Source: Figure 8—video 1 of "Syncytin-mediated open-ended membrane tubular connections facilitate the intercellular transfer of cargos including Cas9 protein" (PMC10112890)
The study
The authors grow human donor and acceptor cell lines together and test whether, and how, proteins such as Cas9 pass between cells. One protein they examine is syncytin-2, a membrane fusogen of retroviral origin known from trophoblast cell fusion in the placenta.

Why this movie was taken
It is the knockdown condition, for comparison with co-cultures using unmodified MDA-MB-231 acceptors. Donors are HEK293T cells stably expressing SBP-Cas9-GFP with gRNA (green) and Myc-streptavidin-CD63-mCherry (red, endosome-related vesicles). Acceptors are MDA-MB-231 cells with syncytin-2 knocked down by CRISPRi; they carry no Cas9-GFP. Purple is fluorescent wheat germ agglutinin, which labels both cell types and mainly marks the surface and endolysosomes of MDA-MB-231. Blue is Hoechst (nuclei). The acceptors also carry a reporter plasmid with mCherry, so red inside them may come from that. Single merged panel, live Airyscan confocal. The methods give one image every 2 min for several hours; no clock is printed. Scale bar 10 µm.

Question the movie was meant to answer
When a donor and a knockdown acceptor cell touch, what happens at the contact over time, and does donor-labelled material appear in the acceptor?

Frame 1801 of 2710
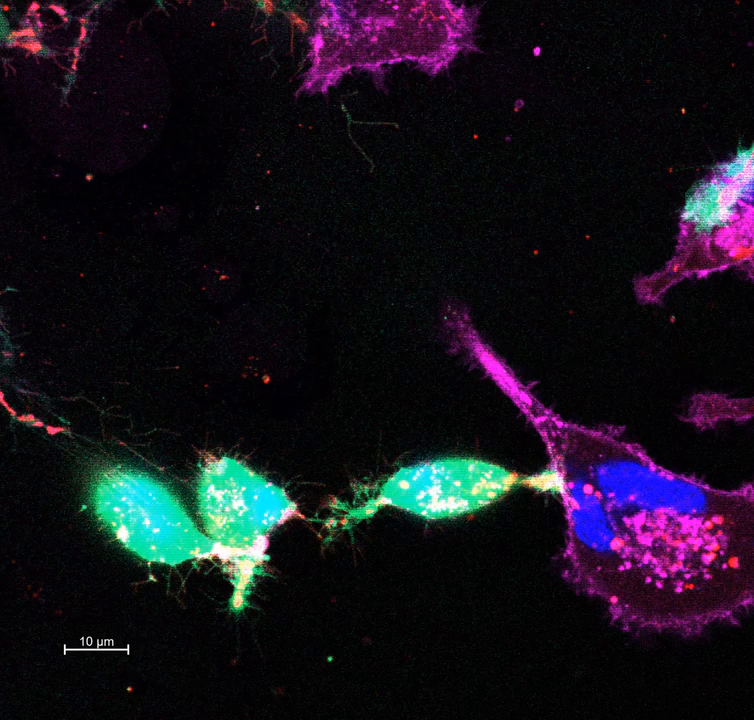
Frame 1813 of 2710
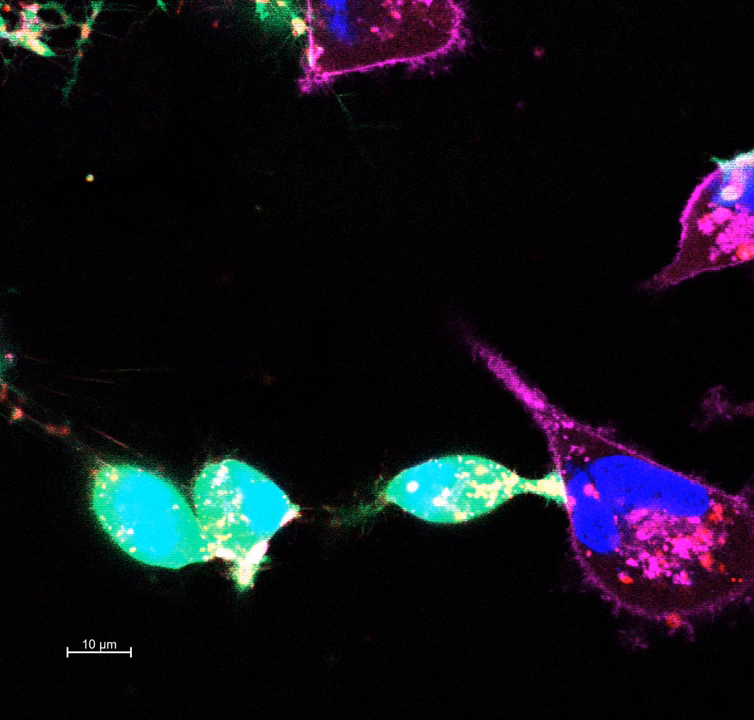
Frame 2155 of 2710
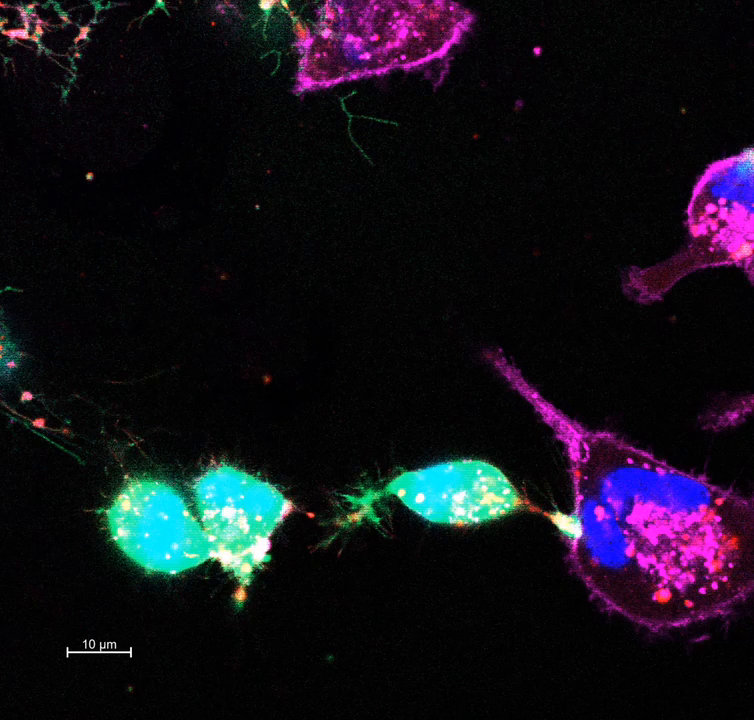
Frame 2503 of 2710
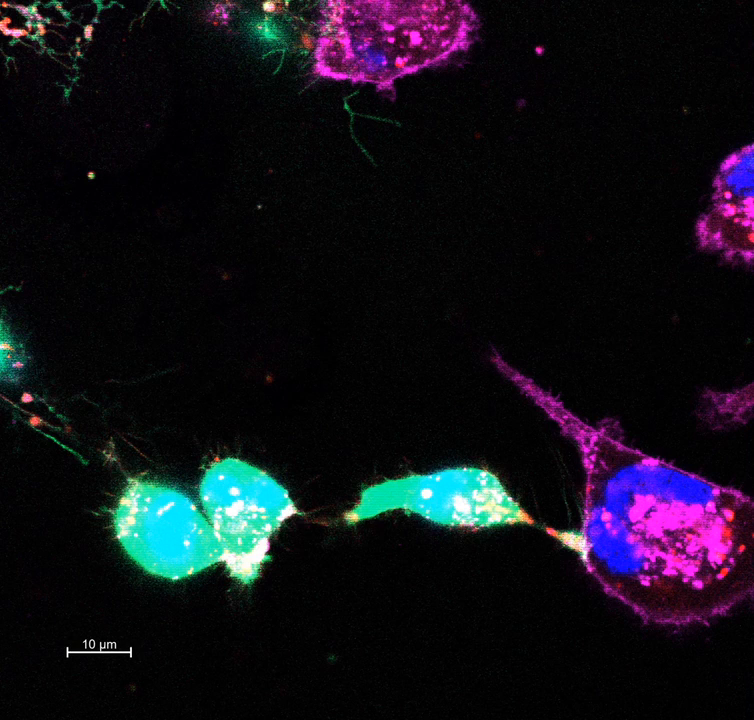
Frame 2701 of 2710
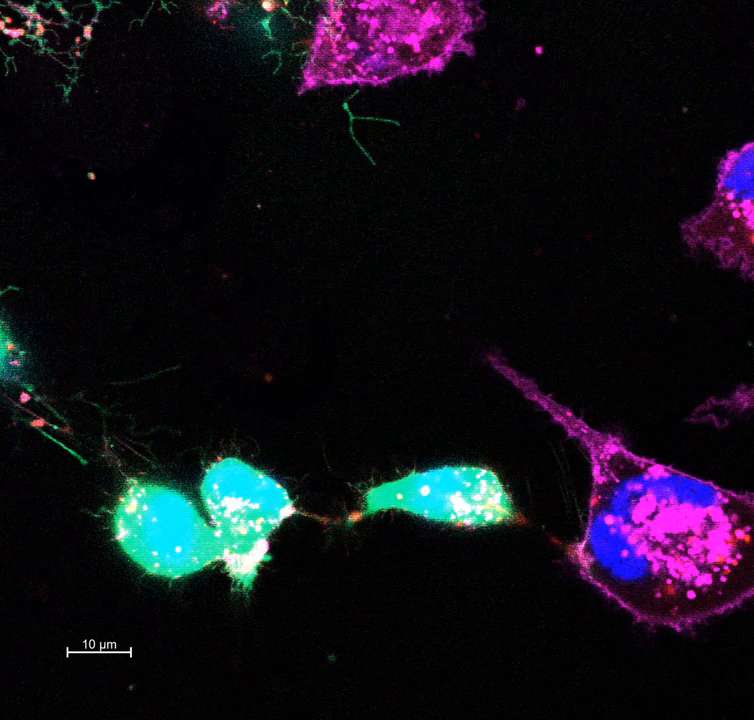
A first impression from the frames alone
The stretched link splits into a CD63-rich, Cas9-poor neck and a distal foot that keeps Cas9-GFP. Frames: from 2083 to 2161 the link becomes a thin CD63-mCherry-dominated strand ending in a swollen foot bright for Cas9-GFP, and this lasts to about 2546. Known: a thin tube has little cytosolic volume for its membrane area, so a soluble label dims before a membrane label. Inference: the foot may be a pinched, semi-isolated packet of donor cytoplasm held on the acceptor, in slow exchange with the donor body. Such a packet could be a precursor of fragment shedding or trogocytosis, a fusion-independent route.

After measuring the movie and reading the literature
Thinning cell link ends in a fading foot
In one link in one movie, the strand from a donor cell to its neighbour thins and loses green Cas9 while its swollen end stays bright for a time, but that end later fades with no measured green gain in the neighbour, and where its contents went is untested.

What could not be tested comes first: whether the foot is sealed from the donor, whether its contents flow back, and what happens at rupture. There is no bleaching experiment, z-stack or EM of this link, the donor body is display-saturated, and the movie stops before separation. The mechanism is therefore open.

What is seen, in 1 of 1 link measured in the one knockdown movie: the link becomes a thin neck with a wide foot on the acceptor. Minimum neck GFP falls from 212 at frame 2081 to about 36 at 2141-2181 while foot GFP is near 240-250. Red remains along the strand.

Several measurements go against the original wording. Neck GFP recovers to 147 at 2241 and 194 at 2341. It follows focus proxies elsewhere in the field, with detrended correlations from 0.25 to 0.51 in size, and the first dip falls at a focus extreme, so part of that dip is probably focus. At 2361-2501 mCherry at the thinnest point is below GFP, so that point is not CD63-rich throughout. Foot GFP falls from 243 at 2441 to 47 at 2701, and mCherry follows from 187 to 82.

The later loss persists over a full focus cycle, so I think the link really thins. Acceptor green stays flat, but a diluted packet could be missed. One partly clipped debris spot shows no comparable bleaching. I favour, at about 50%, a closed adherent protrusion that is stretched and later emptied or lost from the plane. The earlier fall of GFP than mCherry counts against simple withdrawal or focus loss and leaves room for a semi-isolated packet. The neck recovery counts against lasting isolation then, though it coincides with refocusing.

The marker logic is weak: Cas9 can be tethered to CD63 through its tag.

A neck-and-foot shape is clear in 1 of 3 other movies (Fig. 6 video 1, HEK-HEK) and doubtful in Fig. 4 video 1. One protrusion with no visible acceptor contact also forms a stalked bulb. The fading order was not reproduced in the one other link measured. Nothing ties it to syncytin-2 loss.

The source paper describes the link as close-ended; Fig. 8A ends at 270 min, before this stage. Tip excision on a recipient and beaded tubes are known. New is only the late course of one link. Low interest.

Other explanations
1. Focus drift as sole cause: fits much of the 2131-2221 dip; does not fit loss persisting past 2451 over a full cycle. 15% alone; likely as a contributor. A slow tilt or rise of only the link out of plane cannot be excluded.
2. Semi-isolated or severed packet (first reader): for, neck near background from 2561 with residual foot signal and GFP lost before mCherry; against, foot does not stay bright, neck GFP recovers at 2241-2341, strand and red bead remain. 15%.
3. Foot opens into the acceptor: no acceptor rise, but dilution could hide it. 10%.
4. Photobleaching of an unreplenished packet: would favour rival 2; one debris spot argues weakly against. 5%.
5. Other or mixed. 5%.
Display clipping hides amounts in donor and early foot but cannot create the neck dip.

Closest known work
Nearest: PMC10112890 (source, opened): the same link, called close-ended; what is left as new is only the late neck, foot and fading in this one link. PMC11257967 (opened at passages): protrusion tips can bind a recipient and be excised, with pulling on contact a possible force; same idea as the packet reading, but filopodia/cytonemes, and excision is not seen here. PMC7018976 (opened at passages): beads and pearls on membrane nanotubes; same shape class, modelled on thinner tubes. Not opened, abstract only: PMC6781437 (Eph/ephrin trogocytosis), PMC13105407 (nanotube formation and fusion).

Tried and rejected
Steady neck/foot state 2083-2546: rejected, neck GFP recovers in between. Focus as sole cause: thought insufficient for loss after 2451, kept as contributor. Refocus jumps in the window: none after 1811. Transfer to acceptor: no rise, sensitivity uncalibrated. Strong bleaching: not seen in one debris spot. Dim substrate spots as bleach controls: unusable, they follow focus. Earlier draft said the shape repeats in 2 of 3 movies; narrowed to 1 clear and 1 doubtful. A check ran out of memory and was rerun as a check.

